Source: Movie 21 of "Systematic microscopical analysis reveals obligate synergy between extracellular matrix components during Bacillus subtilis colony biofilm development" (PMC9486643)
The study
The authors use time-lapse confocal imaging to follow colony biofilms of B. subtilis NCIB 3610 and mutants lacking extracellular matrix components, and ask how each component affects growth and movement of the biomass.

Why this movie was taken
It is one of a set imaging the biofilm-agar interface from below, just interior to the expanding edge, in wild type and each matrix mutant. This strain lacks tasA, which encodes the matrix fibre protein TasA. About 20% of the founding cells constitutively express GFP (bright) and 80% are unlabelled (dark), giving contrast within the biomass. Single greyscale panel; MSgg agar, 30 °C. The printed clock gives biofilm age, from 12 h to 26 h 42 min; frames appear to be about 18 min apart. Scale bar 100 µm; field about 890 µm wide.

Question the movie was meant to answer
Does the biomass at the agar surface move or change its organisation over time without TasA, and if so, how and in which direction?

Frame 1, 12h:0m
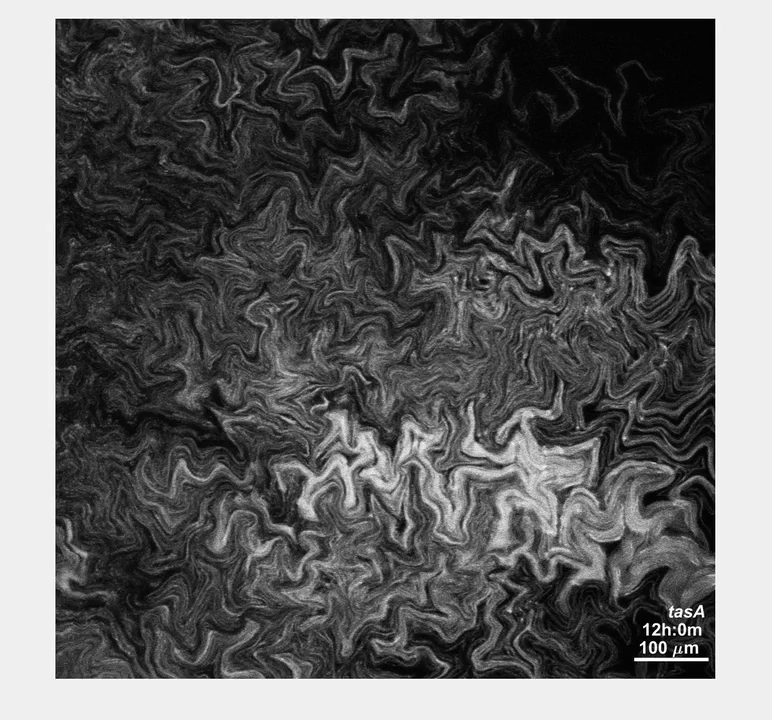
This is the underside of a *Bacillus subtilis* colony biofilm, where cells press against the agar that feeds them. In related biofilms, matrix-producing cells stay joined end to end after division, so a founder grows into long clonal chains that lie side by side in bundles. TasA fibres, exopolysaccharide and the surface protein BslA normally bind and coat this biomass. Here TasA is missing, and the GFP-labelled lineages act as tracers to test whether the basal layer flows, reorganises or stays put without it.

At 12 h the layer is already densely packed and ordered: fine, parallel strands run together for tens to hundreds of micrometres, so chaining and local alignment do not require TasA. Neighbouring strands bend together into nested zigzags and hairpins, the form expected when elongating chains are confined, compressed and buckle. The broad bright folds are probably regions rich in descendants of labelled founders, interlocked with unlabelled kin rather than mixed cell by cell. The darkest corner still contains isolated labelled strands, so it is probably mostly unlabelled biomass, although poorer focus or less contact with the agar could contribute. A single frame shows the folded outcome of earlier growth; it cannot yet show whether the biomass is moving.

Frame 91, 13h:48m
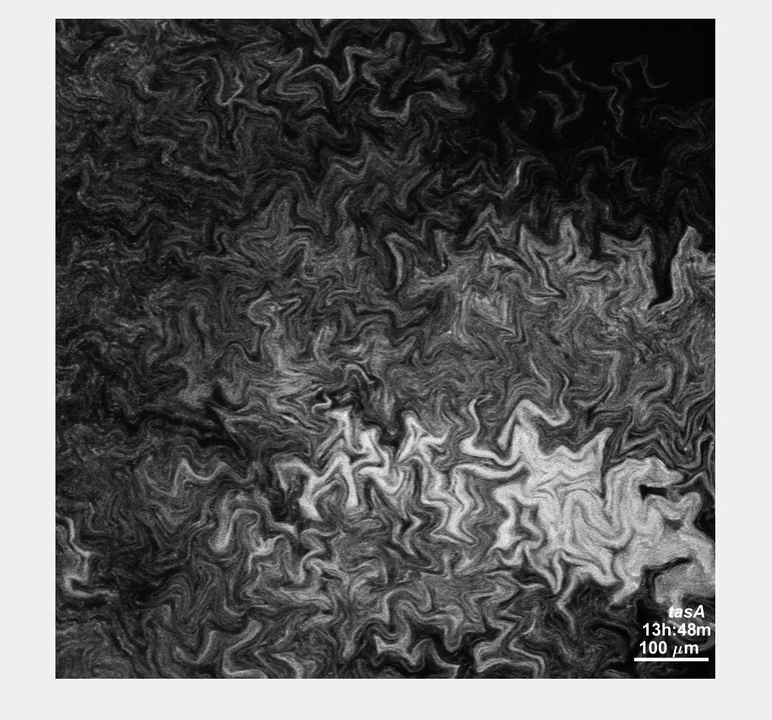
The basal layer is still folding, but only in part of the field. On the side that was less crumpled at 12 h, chains keep elongating between neighbours and agar that give way little, so they probably buckle further. The large GFP-labelled bundle broadens and presses its arches together, roughly halving the dark space in and around its core; the open zigzags of mostly unlabelled biomass beside it tighten, and the dark wedge above becomes a narrow cleft. Biomass here typically shifts about 5 µm and the fastest folds 10 to 20 µm, in differing directions, with a mean bias of only about 2 µm toward the inferred expanding edge. That fits local crowding with a slight outward push better than the whole layer sliding one way. Local speed eases steadily, from about 2.6 to 1.7 µm per hour.

On the opposite side, folds keep their positions and shapes almost exactly, so that biomass is already jammed or has nearly stopped growing at the agar. The mobile side is probably younger and nearer the expanding edge, though the edge is out of view. Without TasA, then, chains still buckle as coherent bundles, with neighbouring lineages remaining largely unmixed.

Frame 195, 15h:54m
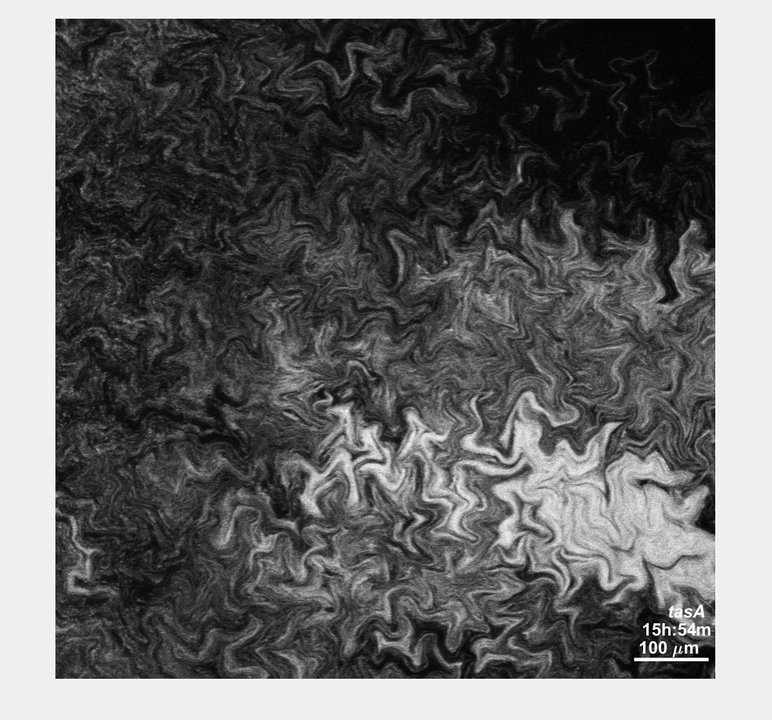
The still-active side of the basal layer is tightening its existing folds rather than making many new ones, and it is slowing down. Nearest the inferred edge, biomass typically moves about 4 µm in two hours, still with a bias of about 2 µm outward; closer to the middle it moves 1 to 2 µm. Arches inside the bundle press together, and the unlabelled pockets and cleft between its lobes shrink to thin slits. Continued chain elongation in confined space probably drives this closure; if those pockets hold cells, some must be squeezed along the cleft or up out of the imaged plane.

The bundle's arm toward the older-looking side barely moves, and folds beyond it stay in register, supporting local jamming over bulk sliding; a uniform drift of a few micrometres across the whole field is probably the sample moving. Some strands there become patchy and speckled and their local alignment weakens. GFP dims slightly in the zone just beyond the arm but not in the oldest-looking biomass, where it begins to rise. Chains may be fragmenting, cells shifting in height, or labelled and unlabelled cells rearranging over a few micrometres; focus drift could also contribute. So without TasA, arrested biomass keeps its position while its fine strand pattern becomes less distinct.

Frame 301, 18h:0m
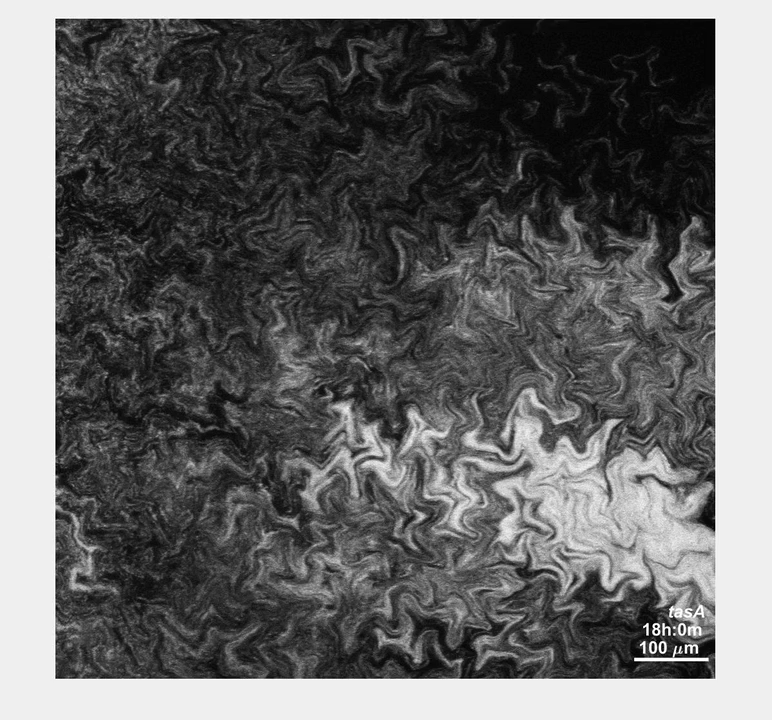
Without TasA, the basal layer has now almost stopped moving. The GFP-labelled bundle, its slits and the cleft above keep their places, with local shifts of only 1 to 2 µm in two hours once the field's uniform drift is set aside. The earlier tightening has nearly run out and the once-active side is joining the jammed side. Elongation at the agar has probably slowed as nutrients or space run short; growth directed upward, out of this plane, would look the same.

What still changes is GFP signal and fine texture on the older-looking side. Just beyond the bundle's tip, a labelled arch gradually fades into its surroundings without moving. Farther out, in the oldest-looking biomass, GFP brightens by roughly 15% and thin curved strands stand out more, while their alignment keeps weakening and the larger folds stay in register. Cells there may be accumulating GFP, packing more tightly or settling closer to the agar; focus drift could also contribute, but a change of detector gain would not brighten one side while the arch fades. Neither change shows directional flow.

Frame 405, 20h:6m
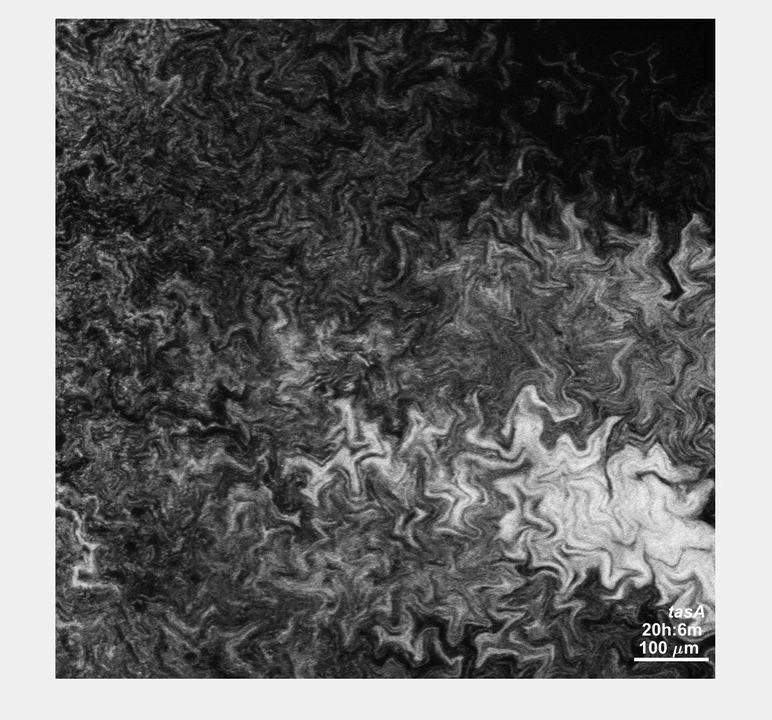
The folded layer is now essentially locked at the agar without TasA: over two hours the GFP-labelled bundle's core, its slits and the cleft above shift by only 1 to 2 µm relative to neighbouring biomass. What movement remains is slow and shared: the oldest-looking biomass and the bundle side draw together by about 1 to 2 µm, too little to count as flow. Chain elongation in this plane has probably almost stopped.

The slow change is in the tracer pattern. The fading seen earlier beyond the bundle's tip now affects the arm itself, whose labelled loops become thinner and slightly dimmer in place. Farther toward the older-looking side, GFP continues to brighten, strands become grainier, and the first rounded dark gaps open among them. A few appear from about 18 to 19 h as faint spots, then darken and widen in place to about 10 µm. They enlarge while the strands beside them brighten, so general dimming or uniform focus drift would not make them; cells leaving this plane, local lysis, or small fluid or gas pockets could. Lineages therefore lose definition locally without the layer flowing.

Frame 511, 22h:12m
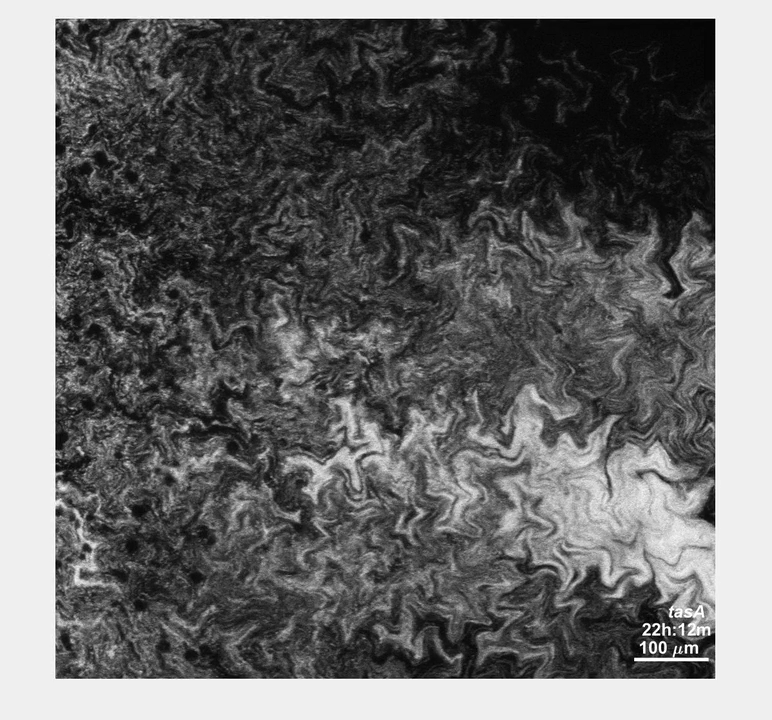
The older-looking part of the basal layer is now opening more discrete gaps while the rest stays locked. Rounded dark spots roughly triple in number there over two hours, and the largest widen from about 10 to 15 µm, holding their positions among folds that also stay put. Uniform focus drift would not readily make such spots while the strands between them stay distinct and keep brightening. Their rounded outline, unlike the elongated shape of chain bundles, also makes replacement by unlabelled lineages less likely. Small fluid or gas pockets, or spots where cells have lifted off the agar or died, fit better; GFP alone cannot separate these. Colonies lacking TasA are known to contain more dead cells than wild type, though this was measured at 48 to 72 h (PMC7171179), so lysis is plausible but not shown here.

Near the GFP-labelled bundle, the core and cleft remain fixed. The arm's loops blur further in place, but the arm as a whole now brightens a little, following the older side, while the core dims slightly. Without TasA, the late change is thus scattered loss of biomass or signal at the agar within an older side that is otherwise gaining GFP, with no bulk flow.

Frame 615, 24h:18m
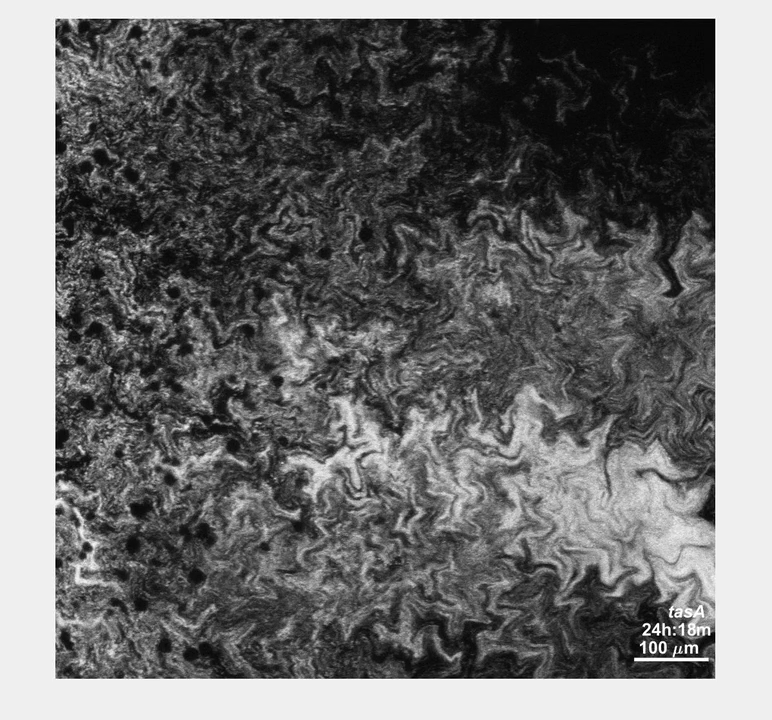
The gaps in the basal layer are spreading from the older-looking side toward the GFP-labelled bundle, while the folded chains around them stay locked. Over two hours the rounded spots become darker, sharper and more numerous, and isolated ones now reach the biomass near the bundle's arm. Existing gaps also widen: the largest go from about 15 to 19 µm, and a few neighbours now touch. Strands beside them are displaced by less than 1 µm, far less than the gaps grow, so the biomass is not being pushed aside by an expanding body in this plane. Cells more probably vanish from the plane through local death, lysis or lifting, or fluid or gas lifts them from beneath. GFP cannot distinguish these.

This spread probably follows local age or starvation, arriving last nearer the inferred expanding edge. GFP keeps rising on the older side and now in the arm too, while the bundle's core dims slightly; the core, slits and cleft keep their places. Without TasA, a maturation-like change thus advances across biomass that itself shows no bulk flow.

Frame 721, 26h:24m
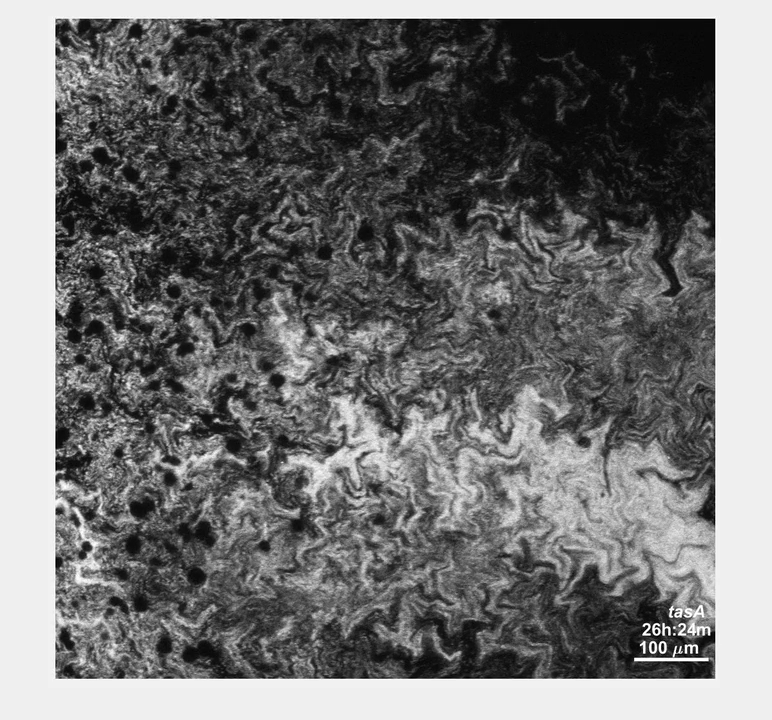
The basal layer is now opening gaps at the GFP-labelled bundle itself, so even the side that stopped folding last is joining the late change. A rounded gap nearly 20 µm across now interrupts the upper margin of the bright core, where the tip of an unlabelled notch met it, and a much smaller one appears inside the core near the end of a slit. Others appear below the bundle and in the moderately labelled biomass above it. Among the older gaps, faint ones darken and fill out in place, and the large ones keep widening more slowly, from about 19 to 22 µm.

Most new gaps now form in the middle of the field, while their number on the oldest-looking side levels off. The ones at the bundle are isolated and lie well beyond the dense cluster, which points to many local openings, appearing later toward the inferred edge, rather than one continuous front. The small gap within bright biomass means labelled cells there have left this plane or lost signal. Lifting over a small fluid or gas pocket, or local lysis, probably explains it, but GFP cannot separate these.

The slits, cleft and surrounding folds stay in register. Without TasA, then, the early local buckling gives way to a jammed layer that changes by opening gaps, while GFP around them on the older side keeps rising.

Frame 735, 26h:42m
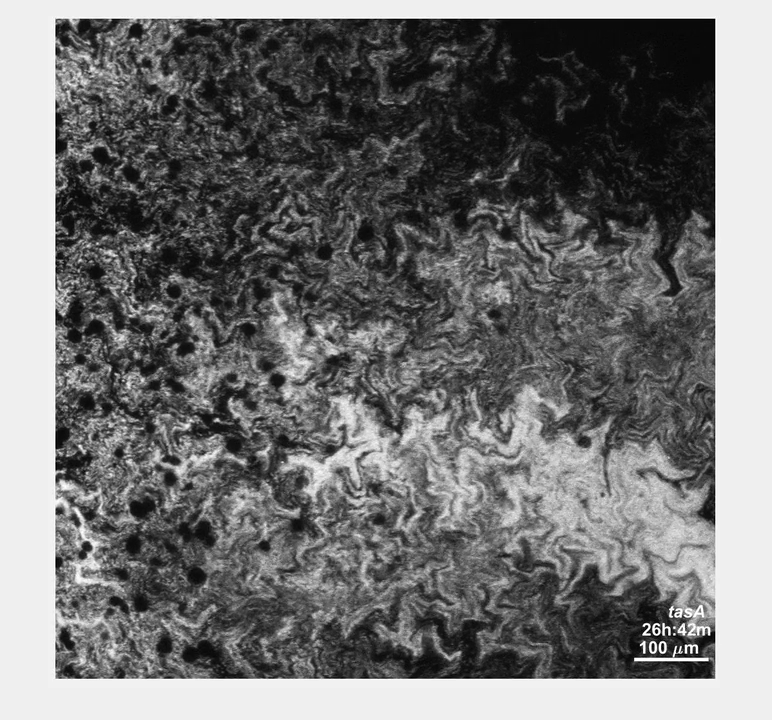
The basal layer did not visibly change in these last 18 minutes. Folded chains, slits and the cleft stay in register, and the gaps keep their positions and sizes. Any slight darkening of the faint gaps is too small to separate from frame-to-frame variation. This fits gaps that develop over hours and then persist, rather than brief openings that chains refill. Lasting lifting over fluid or gas pockets, or local lysis without regrowth, remain the likeliest causes, and GFP still cannot separate them.

Over the whole movie, biomass lacking TasA moves at the agar mainly by local buckling and tightening in the first few hours, in differing directions with a slight outward bias, then jams. Later changes are rounded gaps and a strong rise in GFP between them, both appearing first on the older-looking side, as fine strand alignment fades. Chains can therefore bundle, fold and hold their place without TasA; whether its loss alters the extent of movement or causes the gaps needs the wild-type comparison.

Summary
Without TasA, the basal layer of this *B. subtilis* biofilm still grows as aligned strands, probably chains of daughter cells, that fold where space is short. At 12 h these strands already form nested zigzags, with GFP-labelled lineages interlocked with unlabelled ones. Until about 15 h 54 min, the side inferred to be younger folds further: the labelled bundle compacts, its pockets narrow to slits, and an unlabelled wedge closes to a cleft. Continued chain elongation under confinement probably drives this, while the opposite side is already nearly still. By 18–20 h local movement is down to 1–2 µm in two hours, consistent with jamming or slower growth at the agar. From about 16 h the older-looking side slowly brightens, nearly doubling its GFP signal by the end, while its fine strands lose alignment and the large folds stay put. From about 18–19 h, rounded gaps open there, then multiply and widen, and reach the labelled bundle between 24 h 18 min and 26 h 24 min. They probably mark local lifting, fluid or gas pockets, or lysis.

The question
The movie answers the question partly. Biomass lacking TasA does move and reorganise at the agar, but mostly early and locally: between 12 h and 15 h 54 min, folds on the younger side shift by about 5 µm, and the fastest by 10–20 µm, in differing directions as they tighten. Their mean displacement is only about 2 µm per two hours, toward the inferred edge. From 18 h to 26 h 42 min the bundle, slits and cleft hold their places; the two sides draw together by only 1–2 µm per two hours, so I see no sustained bulk flow. A uniform drift of the whole field, about 20 µm in total, is probably the sample moving. The later change is the opening of gaps within fixed folds. The edge is out of view, so its direction is inferred. Movement out of this plane is invisible, and the effect of losing TasA needs the wild-type comparison.

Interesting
1. Late gaps are scattered and persistent, appear first on the older-looking side, and the largest widen from about 10 µm at 20 h to 22 µm at 26 h without pushing strands aside. Similar gaps form on the older side in this study's *sipW* and *tapA* movies, so they are not unique to this strain. Colonies lacking TasA hold more dead cells, whereas a *tapA* mutant did not (PMC7171179), so lysis alone may not explain them. I am confident of the pattern, not the cause. Test with a dead-cell stain, reflection imaging and z-stacks, in wild type too.

2. The labelled bundle brightens as it compacts, between 12 h and 15 h 54 min. Chains may pack more densely or press closer to the agar, or GFP per cell may rise. Confidence is moderate, since focus could contribute. Test with a second constitutive reporter, cell outlines and z-stacks.

3. From about 16 h, the older-looking side gains GFP and loses fine alignment while large folds stay fixed and, later, the bundle's core dims. Cells may accumulate GFP as growth slows, change height, or rearrange locally within a jammed framework. I am confident of the change, less of the cause, because uneven focus could contribute. Test with high-magnification membrane imaging, a second reporter and a focus reference at the agar.

